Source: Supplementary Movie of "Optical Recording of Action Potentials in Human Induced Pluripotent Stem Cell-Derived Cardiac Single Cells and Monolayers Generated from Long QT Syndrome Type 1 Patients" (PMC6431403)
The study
The authors make cardiomyocytes from iPSCs of three healthy donors and three type 1 long QT patients (KCNQ1 A341V), and record their membrane potential with a dye, in single cells and in dense monolayers.

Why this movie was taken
It accompanies the monolayer recordings. A high-density cardiomyocyte monolayer is loaded with FluoVolt, a fast membrane potential dye (green; brighter when the membrane depolarises), in modified Tyrode's solution. Monolayers in this assay were electrically paced at 1 Hz; the caption does not say whether this one was paced, or whether it is a control or patient line. The single view is a narrow horizontal strip; the recorded region in the monolayer assay was 512 × 32 pixels. The dashed outline is probably that region, and the green bar at right probably an intensity scale. Movies were recorded at 30 frames per second. No clock or scale bar is visible.

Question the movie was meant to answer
How does the dye signal of the monolayer behave over time and across the field?

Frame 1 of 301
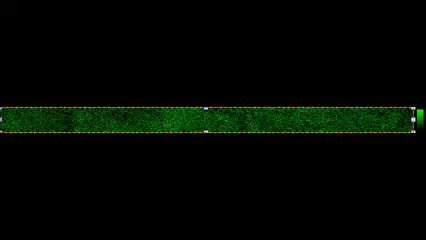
The monolayer is a sheet of human iPSC-derived cardiomyocytes, packed closely enough that gap junctions should let them work as one electrical tissue. In such cells, sodium channels (with L-type calcium channels in the more depolarised, immature ones) drive the upstroke, calcium current holds the plateau, and potassium currents, chiefly IKr and IKs, bring the membrane back to rest. KCNQ1 forms the pore of the IKs channel, so the A341V mutation weakens that current and can delay repolarisation. FluoVolt sits in the plasma membrane and brightens on depolarisation, so each shared action potential should appear as a field-wide flash whose duration reflects how long the cells stay depolarised. At 33 ms per frame, the upstroke will be barely resolved, while a plateau of a few hundred milliseconds should span several frames.

At this moment the cells are probably polarised, between beats: FluoVolt is dim along the whole strip, with no sharp bright front to suggest a travelling wave. One frame cannot confirm this, because the dye gives relative rather than absolute voltage. The modestly brighter patch just short of mid-strip could reflect more membrane or dye there as easily as depolarisation. Individual cell borders are not resolved; the fine grain in the close-up is mostly detector noise.

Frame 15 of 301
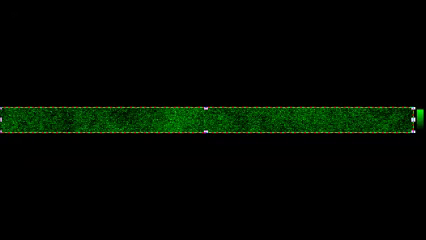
The monolayer has probably depolarised together and is now in the late part of an action potential. FluoVolt stays flat and low for the first 0.2 s, then rises by roughly 15% of its resting level between one frame and the next along the whole strip, and holds for about 0.25 s. An abrupt rise followed by a hold fits sodium and calcium channels driving the upstroke, with L-type calcium current then sustaining a plateau. In the current frame the signal drops by about a quarter of the swing, so repolarisation may be beginning, although a single lower frame cannot show that alone.

No front crosses the strip. In another human iPSC-cardiomyocyte monolayer the impulse travelled at about 20 cm/s [PMC5570338], or some 6 mm per frame here, so gap-junction conduction could carry the beat across a microscope field unseen, though a field-wide change in illumination would look similar. The patch before mid-strip is brighter both before and after the rise, which favours more dye or membrane there over local depolarisation. A repeat of this rise would strengthen the action-potential reading.

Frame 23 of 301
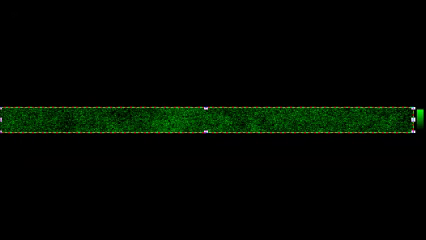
The monolayer completes the repolarisation of the action potential that began 0.2 s into the movie. FluoVolt rests on a slightly lowered shoulder for about 0.1 s, falls steeply by about half of the full swing within one frame, and reaches its low level within about another 0.1 s, where it stays through the current frame. The slight drop suspected earlier was therefore the start of this fall. Spread over about 0.2 s, it is slower than the one-frame rise, as expected when calcium current wanes and IKr and IKs gradually outweigh it; the steep step would be the final, faster phase of repolarisation.

No region clearly recovers first, consistent with gap junctions keeping neighbouring cells at similar voltages. The patch before mid-strip dims too but remains the brightest, again suggesting a static difference in dye or membrane on top of a shared voltage change. From upstroke to half-recovery the beat lasted about 0.38 s, which says nothing about IKs without a control. Bleaching could not produce so sudden a fall, but a lamp step could; a second rise would argue against that.

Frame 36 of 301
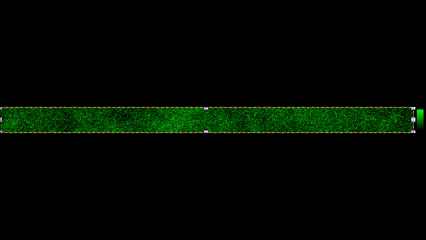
The monolayer begins what is probably a second action potential after a quiet diastole. FluoVolt stays low, with only flicker, for about 0.4 s, then jumps by the full size of the first rise between the last frame and the current one, along the whole strip. During the quiet phase the cells were presumably near their resting or diastolic potential, held there by potassium currents while sodium and calcium channels recovered from inactivation. No slow climb before the rise stands out, though a small pacemaker-like depolarisation would be lost in the flicker.

The new rise comes about 0.97 s after the first, close to the assay's 1 Hz pacing, although spontaneous beating at that rate is also possible. A return of signal argues against bleaching as the cause of the earlier dimming and strengthens the action-potential reading. Both ends and the patch before mid-strip brighten together with no visible front, as expected of well-coupled cells at this frame rate. Only the current frame shows the rise, so a sustained plateau must still confirm it.

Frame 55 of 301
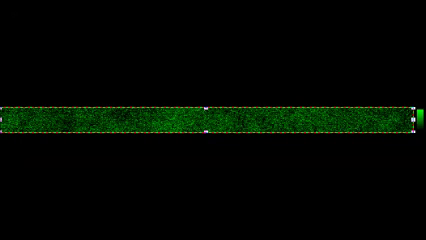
The monolayer has held a second plateau and then repolarised, so the rise seen at the last note was probably a true upstroke. FluoVolt stays raised along the strip for about 0.35 s, sloping slightly downward, then falls steeply within about two frames and trails off over a further 0.2 s into the current low level. This again fits L-type calcium current sustaining the plateau until it inactivates and IKr and IKs prevail; the faint tail may be the last, slow part of repolarisation.

Upstroke to half-recovery lasts about 0.37 s, within a frame of the first beat, which favours a repeating action potential over random drift in the lamp. That similarity says nothing about genotype, because no control is shown. The brighter patch before mid-strip dims with its neighbours without visibly shifting, so contraction moving the cells is a less likely cause, though small movements would be missed. No repolarisation front is resolved.

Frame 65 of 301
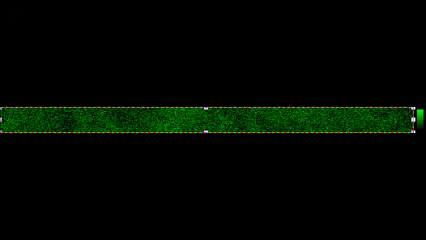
The monolayer spends nearly all of this interval in diastole and is caught starting a third action potential. FluoVolt stays low for roughly 0.3 s with only flicker and no steady climb, so the cells presumably sit near their diastolic potential while potassium current holds them there and their sodium and calcium channels recover from inactivation. The return to a flat, low level also supports the earlier reading that the second repolarisation was complete.

In the current frame the dye has risen by about a third of the usual swing, well above the flicker, about 0.97 s after the second rise, when a regular 1 Hz rhythm would predict the next upstroke. Pacing or steady spontaneous beating could set that timing. The cells at the end farthest from the intensity scale are about halfway up or more and those at the opposite end nearly as far, while the middle lags. Excitation may therefore be reaching the ends slightly before the middle, but one frame is not enough to claim a direction; a sustained plateau must still follow to confirm the beat.

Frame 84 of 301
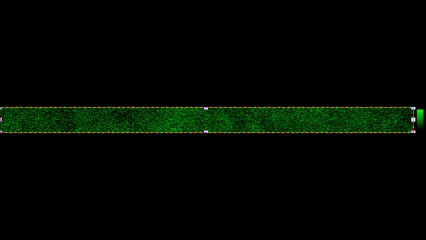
The monolayer has fired and finished a third action potential, so the partial brightening at the last note was its upstroke caught in progress. FluoVolt reaches full height along the whole strip in the next frame, stays raised for about 0.35 s with a slight downward slope, then falls within about 0.1 s to a low level that persists into the current frame. Fast inward current followed by a calcium-supported plateau and potassium-driven repolarisation would explain this sequence.

Three similar rises about 1 s apart make lamp drift or chance flicker unlikely. That regularity fits 1 Hz pacing, though a steady spontaneous rhythm remains possible. The ends and middle are level again one frame after the uneven start, so any lead of the ends lasts less than about a frame, and its direction stays unresolved.

Upstroke to half-recovery is again about 0.36 s, with no second rise during the fall that would suggest an early afterdepolarisation, a known risk when repolarising current is reduced. A small one could be hidden by noise, and its absence does not identify the line as control.

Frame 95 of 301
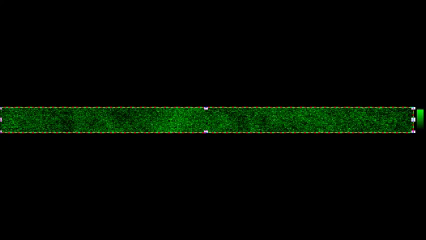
The monolayer begins what is probably a fourth action potential after completing its diastole. FluoVolt stays low with only flicker for about 0.3 s, then jumps to the full height of earlier beats along the whole strip in the current frame. The abrupt change after a flat baseline fits inward sodium and calcium current suddenly outweighing the resting potassium current, though a small, slow pacemaker-like depolarisation would still be lost in the noise.

The rise again comes about 1 s after the last, so each beat leaves the cells enough time to repolarise and recover excitability before the next. So steady an interval favours 1 Hz pacing, without excluding spontaneous beating.

The patch before mid-strip gains the most signal, but relative to its own resting level it rises little more than its neighbours, so more dyed membrane there accounts for most of the difference and it need not be where the beat starts. Both sides brighten in the same frame, with no resolved front. A plateau has yet to follow.

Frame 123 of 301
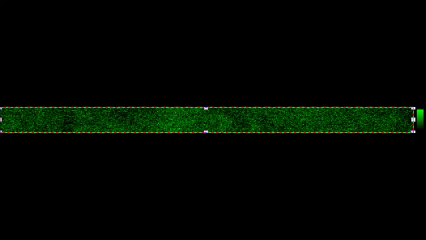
The monolayer has completed its fourth action potential and returned to diastole, so the rise at the last note was probably a true upstroke. FluoVolt stays raised along most of the strip for about 0.3 s, is lower by roughly 0.45 s, and then remains low through the current frame. This again fits calcium current holding a plateau until it inactivates and potassium currents repolarise the membrane.

The long low phase, about half the cycle, gives the sodium and calcium channels time to recover. No second rise interrupts it, so there is no visible sign of a delayed afterdepolarisation or premature beat, though a small one would be lost in the noise.

At the rhythm so far, the next upstroke is due about now, but any brightening in the current frame is within the flicker. The patch before mid-strip falls along with the rest of the strip yet stays brightest, as denser dye or membrane there would predict.

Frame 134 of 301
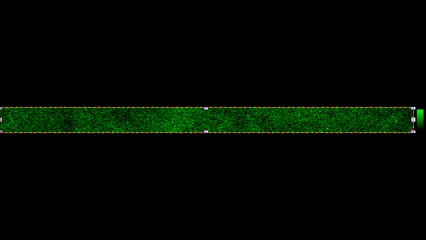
The monolayer has fired its fifth action potential and is now leaving the plateau. FluoVolt reaches full height along the strip in the first frame after the last note, holds for about 0.2 s, and then declines over the final 0.1 s. The rapid onset fits inward sodium and calcium current. The hold fits L-type calcium current roughly balancing potassium efflux, and the late decline would follow as calcium channels inactivate and IKr and IKs gain the upper hand. The signal has given up only about 40% of its swing, so repolarisation is well short of complete.

This upstroke arrives on the beat predicted, about 1 s after the fourth. Five evenly spaced onsets make 1 Hz pacing more likely, though they do not prove it. Both ends rise with the middle in the same frame, so conduction through the coupled sheet remains too fast to reveal a direction here.

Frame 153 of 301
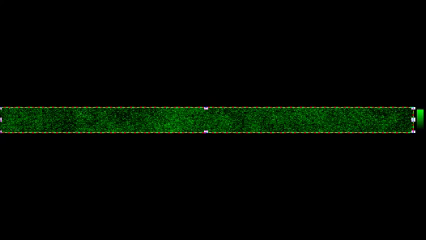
The monolayer finishes repolarising its fifth action potential and then rests in diastole. FluoVolt drops along most of the strip within about 0.1 s of the last note, then stays low with only flicker for the remaining half second or so. This confirms that the earlier slip was the start of repolarisation, and fits potassium current, probably mainly IKr with some IKs, returning the membrane to its diastolic level once calcium current has faded.

The diastolic signal holds flat rather than creeping upward. A strong pacemaker-like depolarisation would lift it, so its absence leans weakly toward cells waiting for a stimulus, although noise could hide a shallow slope. No extra rise interrupts the rest, and the next upstroke is due about now.

The patch before mid-strip settles back to being modestly brighter than its neighbours, and the darker areas keep their places, so this pattern probably reflects fixed dye or membrane differences rather than voltage.

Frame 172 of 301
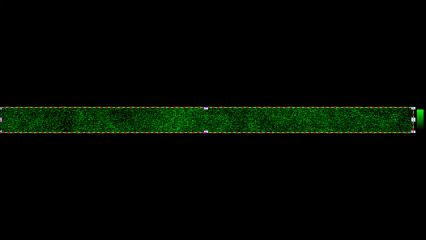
The monolayer has probably fired its sixth action potential and returned to diastole. FluoVolt brightens along most of the strip within about 0.1 s of the last note, stays raised for roughly another 0.2 s, and has faded to its low level by about 0.5 s, where it remains in the current frame. The quick rise and slower fall again fit inward sodium and calcium current, followed by a waning calcium plateau and potassium-driven repolarisation.

The beat arrives on time, so the tissue has now shown no dropped or premature beat over six cycles. If it is paced, each stimulus seems to capture.

The raised phase is again about 0.3 to 0.4 s, with no obvious long-short alternation between beats. Marked alternans, which can accompany unstable repolarisation, is therefore unlikely, although differences of a few tens of milliseconds would be missed. The two ends and the middle rise and fall together, still without a resolved front.

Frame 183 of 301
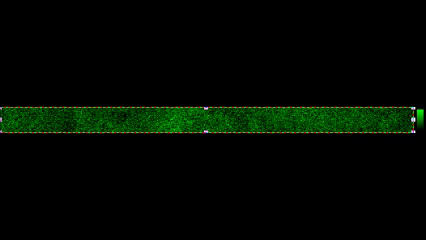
The monolayer has just begun its seventh action potential after an undisturbed diastole. FluoVolt stays low with only flicker for about 0.3 s, then jumps along the whole strip by the current frame to at least the height of earlier beats. The cells presumably rested near their diastolic potential until sodium and calcium channels had recovered enough for inward current to trigger the new upstroke. The plateau has yet to follow, but the step is far larger than the flicker and falls on the predicted beat.

The five intervals since the second upstroke average about 0.98 s. Spontaneous iPSC-derived cardiomyocyte rhythms often drift from beat to beat, so this steadiness favours the assay's 1 Hz pacing, though at 33 ms per frame small variations would be missed.

The patch before mid-strip gains the most signal, as it did at the fourth onset, but every part of the strip reaches about its full swing in the same frame. Extra dyed membrane there therefore remains a likelier explanation than a local origin for the beat.

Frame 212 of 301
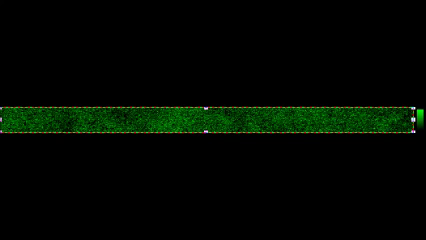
The monolayer has carried its seventh action potential through plateau and repolarisation, so the rise at the last note was a true upstroke. FluoVolt slopes down along the strip over about 0.3 s, then falls to its low level by nearly 0.5 s and remains there for another 0.4 s or so. The sequence matches earlier beats, as expected if each diastole lets calcium channels recover and potassium channels reset to a similar degree before the next upstroke.

The current frame, about 0.97 s after the last onset, catches an eighth upstroke partway, at about half to two-thirds of the usual swing. The end farthest from the intensity scale is already near full height and the opposite end well up, while the middle lags, as in the partly risen frame of the third beat. That repeat suggests the ends, especially the far one, are excited slightly ahead of the middle, perhaps by a wave entering obliquely, although uneven video compression is not excluded.

In other work, the KCNQ1 channel was barely detectable at the surface of unstimulated iPSC-derived cardiomyocytes and mattered most under beta-adrenergic drive [PMC5603700]. Regular beats like these could therefore come from either a control or a KCNQ1 A341V line.

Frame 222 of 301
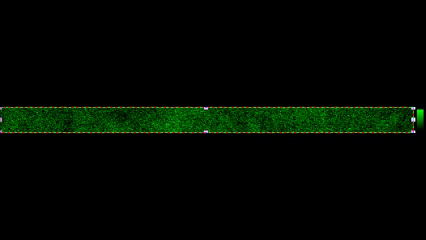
The monolayer completes the upstroke of its eighth action potential and is now starting to repolarise. FluoVolt reaches full height along the strip in the first frame after the last note, so the partial brightening there was this upstroke in progress. The signal holds for about 0.2 s, then slopes down, losing about 30% of its swing by the current frame. During that hold, sustained depolarisation would keep most sodium channels inactivated and the cells refractory, which helps stop a coupled sheet from re-exciting itself. The decline would follow as calcium current wanes and potassium current takes over, but the end of the beat is still to come.

The onset again falls about 1 s after the last. The voltage swing is undiminished after some 7 s of illumination, so bleaching or light damage has not noticeably weakened the response. The middle catches up with the ends within one frame, so whatever lead the far end had was shorter than the frame interval, and the path of excitation cannot be traced further.

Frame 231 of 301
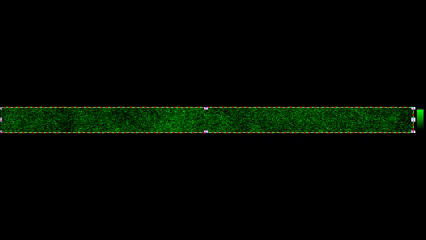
The monolayer has probably finished repolarising its eighth action potential and entered diastole, so the slip at the last note was the start of that fall. FluoVolt dims along most of the strip over roughly the first 0.1 to 0.15 s, then stays low with only flicker through the current frame. The decline takes several frames, against about two for the upstroke, as expected when calcium current wanes and IKr, with some IKs, gradually takes over. In cardiomyocytes generally, the inward rectifier IK1 helps complete this return, but it is often small in iPSC-derived cells.

The strip dims broadly, and no region visibly stays depolarised after its neighbours. Current through gap junctions probably averages out differences in repolarisation between individual cells, something isolated cells cannot do, although lags shorter than a frame or two would be missed. The raised phase again lasts very roughly 0.3 to 0.4 s, and no secondary rise interrupts the fall.

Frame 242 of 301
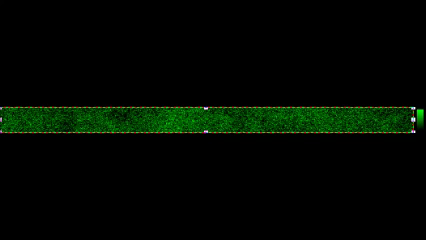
The monolayer has just begun its ninth action potential after an undisturbed diastole. FluoVolt stays low with only flicker for about 0.3 s, then jumps to the height of earlier beats along the strip in the current frame. This fits sodium and calcium channels, recovered from inactivation during the rest, reopening together to overcome the resting potassium current. The plateau has yet to follow, but the step is well above the flicker.

The seven intervals since the second upstroke again average about 0.98 s, with no accumulating drift in the rhythm. Such stability further favours 1 Hz pacing, and the small shortfall from 1 s could simply reflect a true frame rate slightly below 30 per second. A very steady spontaneous pacemaker is not excluded.

The patch before mid-strip gains the most signal, as at the fourth and seventh onsets, yet both sides make most or all of their own full swing in the same frame. Gap-junction coupling probably brings the whole strip to threshold within about a frame, so the beat's origin stays unresolved and may lie outside the view.

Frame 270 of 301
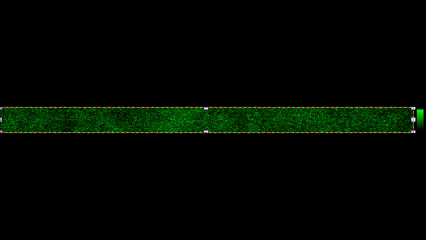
The monolayer has probably completed its ninth action potential and returned to diastole, so the rise at the last note was a true upstroke. FluoVolt stays raised along most of the strip for nearly 0.2 s, is weakening by about 0.3 s, and is low by nearly 0.5 s. It then remains low, with only flicker, through the current frame. Calcium current fading against IKr and IKs would again explain the gradual fall.

The decline follows much the same course as after the seventh upstroke, so repolarisation shows no obvious lengthening or shortening late in the recording. Steady repolarisation is what a constant rate should give, because action potential duration depends on the preceding diastole. Changes of a few tens of milliseconds would still escape notice.

No extra rise interrupts the rest, giving no visible sign of an afterdepolarisation. The next upstroke is due within a frame or two, but nothing above the flicker marks it yet.

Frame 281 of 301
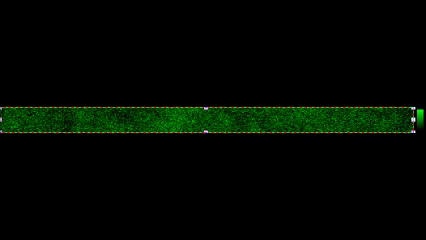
The monolayer has fired its tenth action potential and is now beginning to repolarise. FluoVolt jumps along the whole strip in the first frame after the last note, peaks within the next three, then slopes down to about 60% of its swing above the diastolic level by the current frame, a third of a second later. The gradual weakening suggests the plateau slopes downward rather than staying flat, as if calcium channel inactivation and growing potassium current, mainly IKr with some IKs, shift the balance by degrees. Most earlier plateaus sloped in the same way, so this shape is a property of the beat rather than flicker.

The upstroke comes nearly 1 s after the ninth, on the predicted beat. The swing is as large as at the start after about 9 s of illumination, so the cells are still excitable and enough working dye remains to report it.

The end near the intensity scale rises along with the far end and middle. No front is resolved, which still fits rapid gap-junction conduction.

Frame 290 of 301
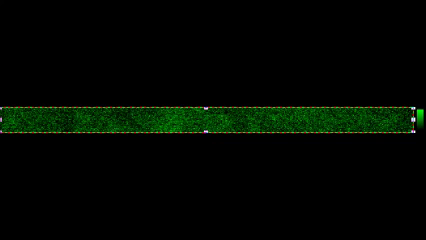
The monolayer finishes repolarising its tenth action potential and enters diastole, so the weakening at the last note was the start of that fall. FluoVolt drops through the remaining 60% or so of its swing along the strip within about 0.1 s, settles a little further, and then stays low with only flicker through the current frame. This steep final fall matches the end of earlier beats, when IKr, with some IKs, outlasts the calcium current.

No extra rise interrupts the fall or the early rest, so ten beats have passed without a visible afterdepolarisation. In cardiomyocytes generally, SERCA pumps and the sodium-calcium exchanger clear calcium from the cytosol around this phase, but a voltage dye does not report that.

The patch before mid-strip dims with its neighbours and stays brightest, again as expected of fixed dye or membrane differences. At this rhythm, the next upstroke is due about 0.3 s from now, near the end of the movie.

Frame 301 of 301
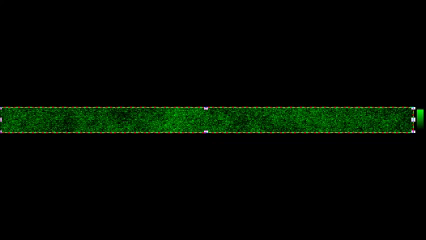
The monolayer has just begun its eleventh action potential as the recording ends. FluoVolt stays low with only flicker for about 0.3 s, then jumps to full height along the whole strip in the current frame, as expected when recovered sodium and calcium channels open together against the resting potassium current. No plateau can be seen to confirm it, but the rise matches the earlier ones in size and falls on the predicted beat.

Nine intervals since the second upstroke average about 0.98 s, most simply explained by 1 Hz pacing with each stimulus captured, though a very steady intrinsic rhythm is not excluded.

Across the movie, the strip rises and falls as one unit to within about a frame, with no dropped beat or visible afterdepolarisation. Gap junctions probably provide that unity. Only the two upstrokes caught partway, the third and eighth, hint that the ends lead the middle. The patch before mid-strip stays brightest in both phases, so it probably reflects dye or membrane density. Subtle IKs loss would need faster traces and a control, so genotype remains open.

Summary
The strip behaves as a coupled sheet of iPSC-derived cardiomyocytes that share repeated action potentials. FluoVolt first rises about 0.2 s into the movie, then again near 1.2, 2.1, 3.1, 4.1, 5.1, 6.1, 7.0, 8.0, 9.0 and 10.0 s. That makes ten complete beats and an eleventh onset in the last frame. Most rises are complete, or nearly so, between one frame and the next and lift the signal by about 15%. The plateau then slopes gently down for about 0.3 s and falls steeply over the next 0.1 to 0.15 s, sometimes with a short tail. The cells then rest for roughly half the cycle. In cardiomyocytes generally, sodium and calcium currents drive the upstroke, L-type calcium current holds the plateau, and IKr with some IKs repolarises the membrane, while sodium and calcium channels recover during diastole. The movie shows voltage only, so these currents are inferred. No beat is visibly dropped, premature or interrupted by an afterdepolarisation. Gap junctions probably keep the strip together.

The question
The movie answers this largely for time and partly for space. Over time, FluoVolt rises and falls rhythmically about every 0.98 s, with rises at frames 7, 36, 65–66, 95, 124, 154, 183, 212–213, 242, 271 and 301. Averaged along the strip, each swing is more than ten times the frame-to-frame flicker of diastole in most beats. Upstroke to half-recovery lasts 0.34 to 0.38 s, without alternation and without loss of swing over 10 s. Across the field, both ends and the middle change together to within about a frame. The kymograph samples only a short line across the strip, so that synchrony rests on the frames themselves. Two upstrokes caught partway, the third and eighth, show the ends, especially the one far from the intensity scale, ahead of the middle. Upstroke speed, conduction direction, pacing and genotype remain unanswered. In another study paced at 1 Hz, half-repolarisation took about 350 ms in control single cells and 477 ms in cells with a different KCNQ1 mutation [PMC4396080]. The beats here lie nearer the first value, but the cell format, dye signal and mutation differ, so this does not identify the line.

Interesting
First, the rhythm barely drifts, with nine intervals averaging about 0.98 s. This probably means 1 Hz pacing with full capture and a frame rate slightly below 30 per second, but a steady intrinsic pacemaker could do the same; denser iPSC-cardiomyocyte cultures beat more slowly and regularly in other work [PMC7789971]. I am confident of the regularity and less sure of its cause. Recording a stimulus marker, then stopping or changing the pacing, would decide it.

Second, the ends lead the middle in the two partly risen frames. Excitation may enter obliquely or from more than one side, although uneven video compression could contribute. Confidence is low to moderate, because only two frames show it. The original recording at several hundred frames per second, mapped for activation time, would test it.

Third, the patch before mid-strip stays brightest in diastole and plateau, yet its change relative to its own resting level is within the range of other regions. It probably holds more dye or membrane, perhaps from thicker or overlapping cells. I am moderately confident. A membrane stain would test it.

Fourth, no displacement of the bright and dark areas accompanies the beats. Contraction may be weak, anchored or pharmacologically blocked. Confidence is low, because a fixed camera pattern could hide small movements. Simultaneous bright-field motion tracking, with and without a myosin inhibitor, would distinguish these.

